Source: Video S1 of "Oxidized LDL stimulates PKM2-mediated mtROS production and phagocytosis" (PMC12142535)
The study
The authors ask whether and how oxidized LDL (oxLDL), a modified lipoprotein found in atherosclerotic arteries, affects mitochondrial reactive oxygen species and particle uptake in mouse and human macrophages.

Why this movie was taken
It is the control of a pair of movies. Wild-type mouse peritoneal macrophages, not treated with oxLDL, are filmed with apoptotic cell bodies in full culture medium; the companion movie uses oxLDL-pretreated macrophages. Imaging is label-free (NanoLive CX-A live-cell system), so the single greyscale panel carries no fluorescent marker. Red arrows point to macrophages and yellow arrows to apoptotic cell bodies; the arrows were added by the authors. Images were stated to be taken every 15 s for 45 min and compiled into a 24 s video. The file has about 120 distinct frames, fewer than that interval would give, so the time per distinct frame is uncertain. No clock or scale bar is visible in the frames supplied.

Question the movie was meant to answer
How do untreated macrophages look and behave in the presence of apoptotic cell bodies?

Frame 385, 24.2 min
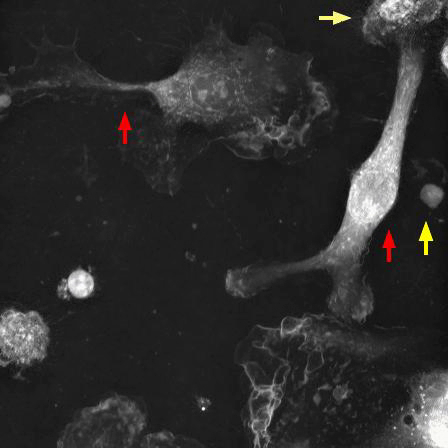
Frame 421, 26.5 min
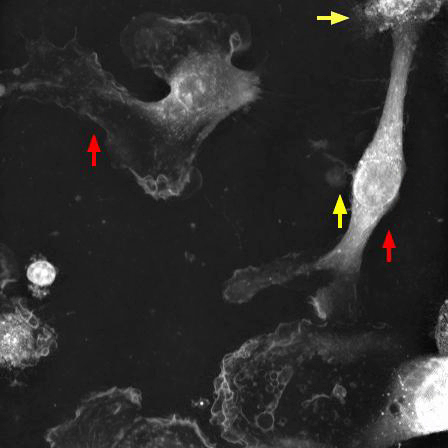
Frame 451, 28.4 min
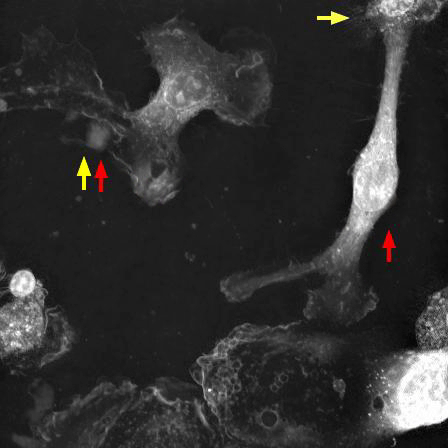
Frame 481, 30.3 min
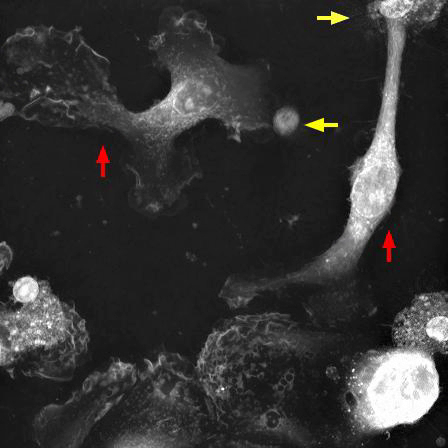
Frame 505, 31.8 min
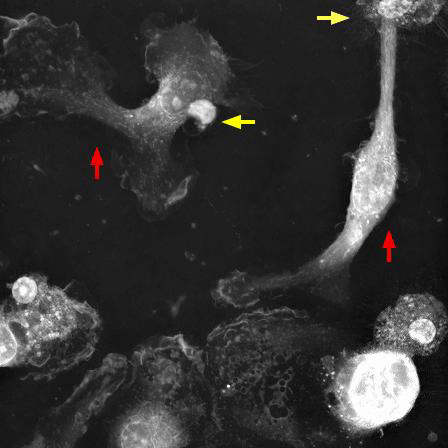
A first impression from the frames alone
A possible phagosome grows and loses a bulb-tipped tubule about ten minutes after being covered. SEEN: the small body, covered by the lamella near 16 min, has a smooth round outline through 24.2 min. At 25.7, 26.5 and 27.0 min it carries a curved strand about two body widths long that points toward the ruffled margin and ends in a small swelling; by 28.2 min the strand is gone. KNOWN: phagosomes and macropinosomes extend tubules that recycle membrane and help resolve the compartment. INFERENCE: if the body is internal, this could be label-free tubulation of an early phagosome, and it would bear on the uptake the notes left unresolved. A mitochondrion, a thread of debris or a neighbouring macropinosome touching the body could look the same.

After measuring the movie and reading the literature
Thread joins and leaves a covered particle
In one macrophage, a thread-like structure appears beside a particle the cell has just covered, looks joined to it for seven images (about two and a half minutes), then separates and vanishes; its far end was seen before the join, which hints at docking rather than growth, but what it is was not tested.

This rests on one strand, one body and one cell. Depth, membrane identity and whether the body is inside the cell cannot be tested from this file.

A large control macrophage spreads over a small spiky body resting on the glass. The body stays put until the lamella reaches it near frames 247-259, is then shifted about 25 px, and later lies beside the dense cell body as the two converge. That fits uptake, but carriage under or on the cell would look the same.

The strand is real. In 7 of 7 images (frames 391-427, about two and a half minutes) a thread links the body to a point nearer the ruffled margin. At 433 it has parted from the body and at 439 it is gone. A measure that does not use hand-chosen tips agrees, and of 150 random points in the same lamella only 2 gave a run as long. Those points are not independent, so chance overlap is unlikely but not excluded.

Growth from the body is less well supported. The outer bulb is visible in 3 of 3 images before the join (373-385), and the body end lets go first. Yet the gap is faint: connection strength climbs gradually, 0.75, 1.5, 1.0, then 2.0. A thin connection out of plane could have existed already, and the strand does lengthen by about a third once joined. I put docking at about 52% and outgrowth at about 28%.

What docked is unknown. A mitochondrion is possible: such tubules are visible in label-free holotomography, other rods lie near the body, and at frame 349 a different thread meets it. Against that, this strand is longer and brighter than most rods and wider at 385-397. An endocytic tubule is also possible: the margin had just ruffled and a nearby ring vacuole carries its own strand. Macrophage premacropinosomes can become inward-moving tubules, and in Dictyostelium early macropinosomes fuse with phagosomes.

In the oxLDL movie the one comparable covered particle showed no marginward strand in 41 images, too few particles to draw a contrast. The source paper's text passages, supplement, Figs 1-2 and graphical abstract do not mention the event.

The nearest known work is the phagotubule literature reviewed in PMC7984381. What remains new is one label-free view of joining and parting, with no cause shown. A mitochondrial dye, a membrane dye and the raw stack at frames 367-439 would settle it.

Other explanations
1. Tubule growing from an early phagosome (first reader): about 28%. For: joined 7 of 7 images, lengthens, parts at its base; early macrophage phagotubules are known. Against: outer bulb visible before the connection in 3 of 3 images, though the gap is faint.
2. Ruffle fold or extracellular thread above or below the body: about 11%. For: heavy ruffling nearby; spiky body before covering. Against: strand lies behind the margin; not present on the exposed body.
3. Chance overlap in projection: about 8%. For: 2 of 150 random anchors matched the 7-image run; 10 other rod detections lay within 13 px of the body centre over 18 images, after leaving out one that is the arm itself. Against: most anchors (81 of 150) had no such image at all.
4. Encoding artefact: about 1%. Frames are exact holds with no splice in the event.

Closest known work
Nearest: PMC7984381 (opened), a review stating that macrophage phagosomes form tubules early for recycling and late for resolution. Same: tubule on a phagosome. Differs: fluorescence, known identity. What is left as new is only a single label-free view of a thread joining and leaving a covered body, with the outer end seen first.
PMC8203412 (opened): Rab10 tubules from premacropinosomes move inward in RAW264 cells; no docking on phagosomes in the passages read.
PMC13143211 (opened): early macropinosomes cluster at and fuse with phagosomes in Dictyostelium; vesicles, labelled, not macrophages.
PMC8325962 (opened): recycling tubules on macropinosomes in RPE-1 cells.
PMC6922317 (opened): holotomography resolves mitochondrial tubules label-free; supports the mitochondrion reading.
No closer label-free record in 9 searches of open papers, which is a limited search.

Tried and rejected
Outgrowth order: repeated without hand-read tips; outer bulb still first, but the gap is faint and the change gradual, so docking was lowered. The direction null of a check is weak, since top null paths in joined frames follow the strand and one at 385 (1.2) exceeded the strand's own gap value (1.0); replaced by the anchor null of a check. The earlier statement that the strand is no wider than other rods was wrong for 385-397 and is withdrawn. Substrate dot by maximum brightness failed, replaced by template matching. No micrometre values: pixel size unknown.

